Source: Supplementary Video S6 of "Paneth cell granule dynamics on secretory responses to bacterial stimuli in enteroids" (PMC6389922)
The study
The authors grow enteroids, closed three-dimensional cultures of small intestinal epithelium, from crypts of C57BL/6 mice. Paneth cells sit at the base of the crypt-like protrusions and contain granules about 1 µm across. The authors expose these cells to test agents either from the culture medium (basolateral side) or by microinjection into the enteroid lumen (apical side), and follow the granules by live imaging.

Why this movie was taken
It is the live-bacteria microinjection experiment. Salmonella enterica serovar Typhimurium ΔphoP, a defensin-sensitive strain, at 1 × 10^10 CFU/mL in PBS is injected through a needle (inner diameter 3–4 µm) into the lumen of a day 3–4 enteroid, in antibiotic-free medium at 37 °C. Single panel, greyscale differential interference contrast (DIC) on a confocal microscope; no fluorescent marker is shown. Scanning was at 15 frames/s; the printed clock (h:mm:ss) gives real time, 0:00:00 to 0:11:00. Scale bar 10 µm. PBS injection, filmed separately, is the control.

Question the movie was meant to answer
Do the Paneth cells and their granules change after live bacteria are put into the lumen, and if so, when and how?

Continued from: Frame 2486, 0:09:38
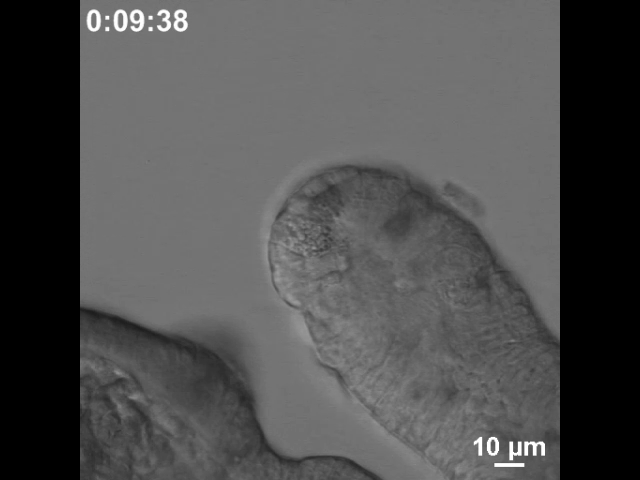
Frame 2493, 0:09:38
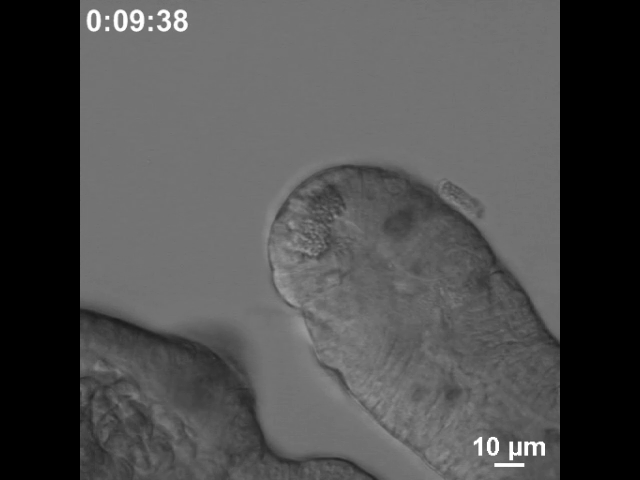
The upper Paneth cell has kept a large granule store about eight minutes after the dense Salmonella dose. Its granules sharpen within the same clock second, individually resolved and crowded to a rounded lumen-facing edge. The attached material outside the bud sharpens too, while cell outlines beside the lower Paneth cell soften, so this is a focal shift and no new granules were made. The paler, ragged look I offered as possible gradual loss in this cell was therefore mainly defocus.

The lower cell also remains well stocked, and its granule field is still blunt in this different plane. The fine specks persist just beyond it, across a narrow paler gap, so they probably belong to a structure with some depth, such as viscous secretion or mucus, or a granule-bearing apex that is tilted out of plane. Partial release from this cell remains plausible but unproven, and neither cell has emptied. The bacteria still cannot be resolved.

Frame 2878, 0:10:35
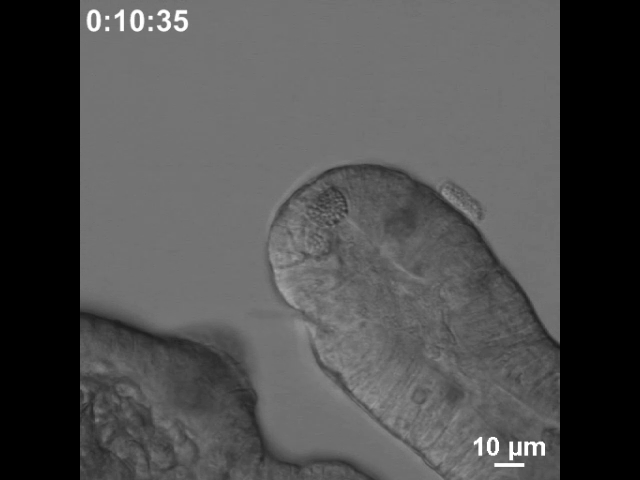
The upper Paneth cell remains heavily stocked about nine minutes after the dense Salmonella dose. From 9:48 its granules are crisp and crowded into a rounded mass roughly 14 µm across that reaches the lumen-facing edge, and they stay so through 10:35 with no cavity or large shrinkage. Whatever caused its granule field to recede at 8:53–9:06 therefore cost it little of its store.

The lower cell's granules occupy a smaller, paler patch. Most of the reduction appears between 9:38 and 9:48, as cell outlines and a luminal border also change, and the cell looked similarly sparse in a matching plane at 4:57, so a new optical plane explains that step better than discharge. From 9:48 to 10:35 the patch keeps changing and softens while the neighbouring bud stays almost unchanged, so slow movement of the cell or gradual loss may add to it. The specks beyond its apex are no longer distinct, leaving partial release unproven.

The far epithelium's apical border is visible again, running from beside the upper cell toward the neck. It now lies about 8 µm further inward than in a matching plane at 4:57, with no open cavity beside it, which confirms that the lumen has collapsed to little more than a slit. Fine texture along it could be bacteria, mucus or cell apices, so bacterial survival cannot be judged.

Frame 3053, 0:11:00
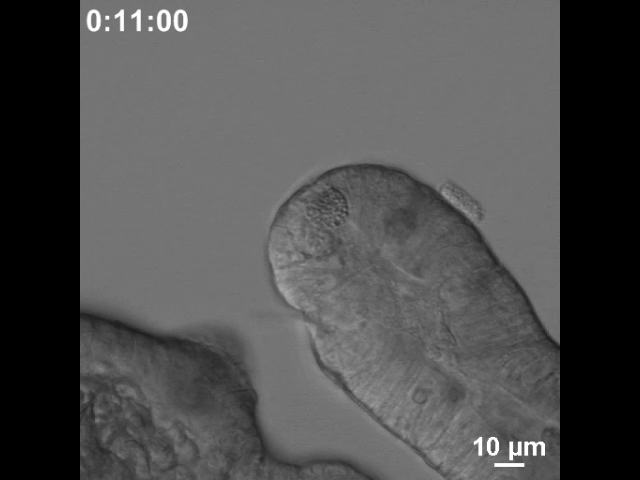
The upper Paneth cell still holds most of its granule store at the end of the movie, about nine and a half minutes after the dense Salmonella dose. Over these 25 s its granule field keeps its outline and reaches the lumen-facing edge, but becomes paler and looser on the side away from the lumen. Exocytosis would be expected to clear the apical side first, and the nearby luminal border fades too, so a small shift of plane or of the cell is the likelier cause.

The lower cell's patch dims further, leaving few distinct granules. The neighbouring bud and the far flank barely change over the same seconds, so a general focal drift explains this dimming poorly. Gradual partial secretion since about 8:53 remains a real possibility, but the crypt base has also been moving, and the cell could be sliding out of the plane as the collapsed bud reshapes.

The movie therefore shows no abrupt emptying of either cell; delayed, partial release from the lower one is plausible but unproven. The epithelium stays intact, and the bacteria's fate cannot be judged.

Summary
The crypt bud is a closed epithelial sac whose Paneth cells store antimicrobial granules facing the lumen. The epithelium bent under the needle until about 0:24, recoiled at 0:25, and was confirmed pierced when injected fluid inflated its lumen at 1:09. It recoiled elastically by 1:10, so junctions and matrix probably held pressure around the shaft. A dense Salmonella dose arrived at 1:30–1:31, carried by flow, and the needle left by 2:06. The bacteria then remained mostly short of the crypt base.

From about 2:35 the lumen deflated steadily, from about 43 µm at mid-length to just under 30 µm at 4:57. The clock skips 4:59–8:30, and by 8:30 the cavity had closed almost completely. Both Paneth cells stayed granule-filled through puncture, stretch and the first minutes of exposure; repeated fading and return of granules was focal drift. Over about 8:53–9:06 both granule fields drew back from the lumen while the neighbouring bud stayed unchanged, and by 11:00 few distinct granules remained in view in the lower cell, while the upper cell kept most of its store. Bacterial fate could not be judged.

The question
The movie answers this only partly. It shows that live bacteria reached the lumen (1:31, 2:35) and that neither visible Paneth cell emptied abruptly in the following minutes: granules are still crowded at 2:35, 3:58 and 8:30. The one candidate response is late. At about 8:53–9:06, seven and a half minutes after the dose, the granule fields retreat by a few micrometres and a pale space opens at the apices; the lower cell's field then dims to 11:00. This retreat is local and not a focal artefact, and would fit delayed, partial apical secretion. It is far smaller than the response in the study's carbachol movie, where granules withdraw behind a large pale apical dome within about two minutes. Bodily movement of the crypt base contributes, and no granule was seen fusing with the membrane. The PBS movie shows packed Paneth cells throughout but ends at 3:00, so it cannot serve as a control for so late a change; a longer one is needed.

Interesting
First, Salmonella left a zone of about 20 µm at the crypt base nearly free from 2:04 to 2:35; the gap looked nearer 10 µm at 3:58, in another plane. Mucus or poor motility could explain it, since swimming Salmonella reach 25–55 µm/s (PMC3406100). The gap is clear, its cause uncertain. Fluorescent, motile and non-motile strains with labelled mucus would test this.

Second, the Paneth cells flattened during inflation yet kept their granules, suggesting that brief stretch is a weak secretory trigger. I am fairly confident there was no large discharge. Controlled PBS pressure steps with calcium and granule-dye imaging would reveal smaller release.

Third, the lumen emptied over minutes after the needle left, bringing opposite epithelial surfaces and any remaining bacteria close to the Paneth cells before the late granule retreat. I am confident of the deflation, because the cavity narrows continuously and is gone in planes that match earlier ones. Its cause is open: drainage down the neck, absorption, or a slow leak at the puncture. A luminal tracer in three-dimensional imaging, with and without myosin or ion-transport inhibitors, would separate these and show whether closure itself prompts the Paneth response.

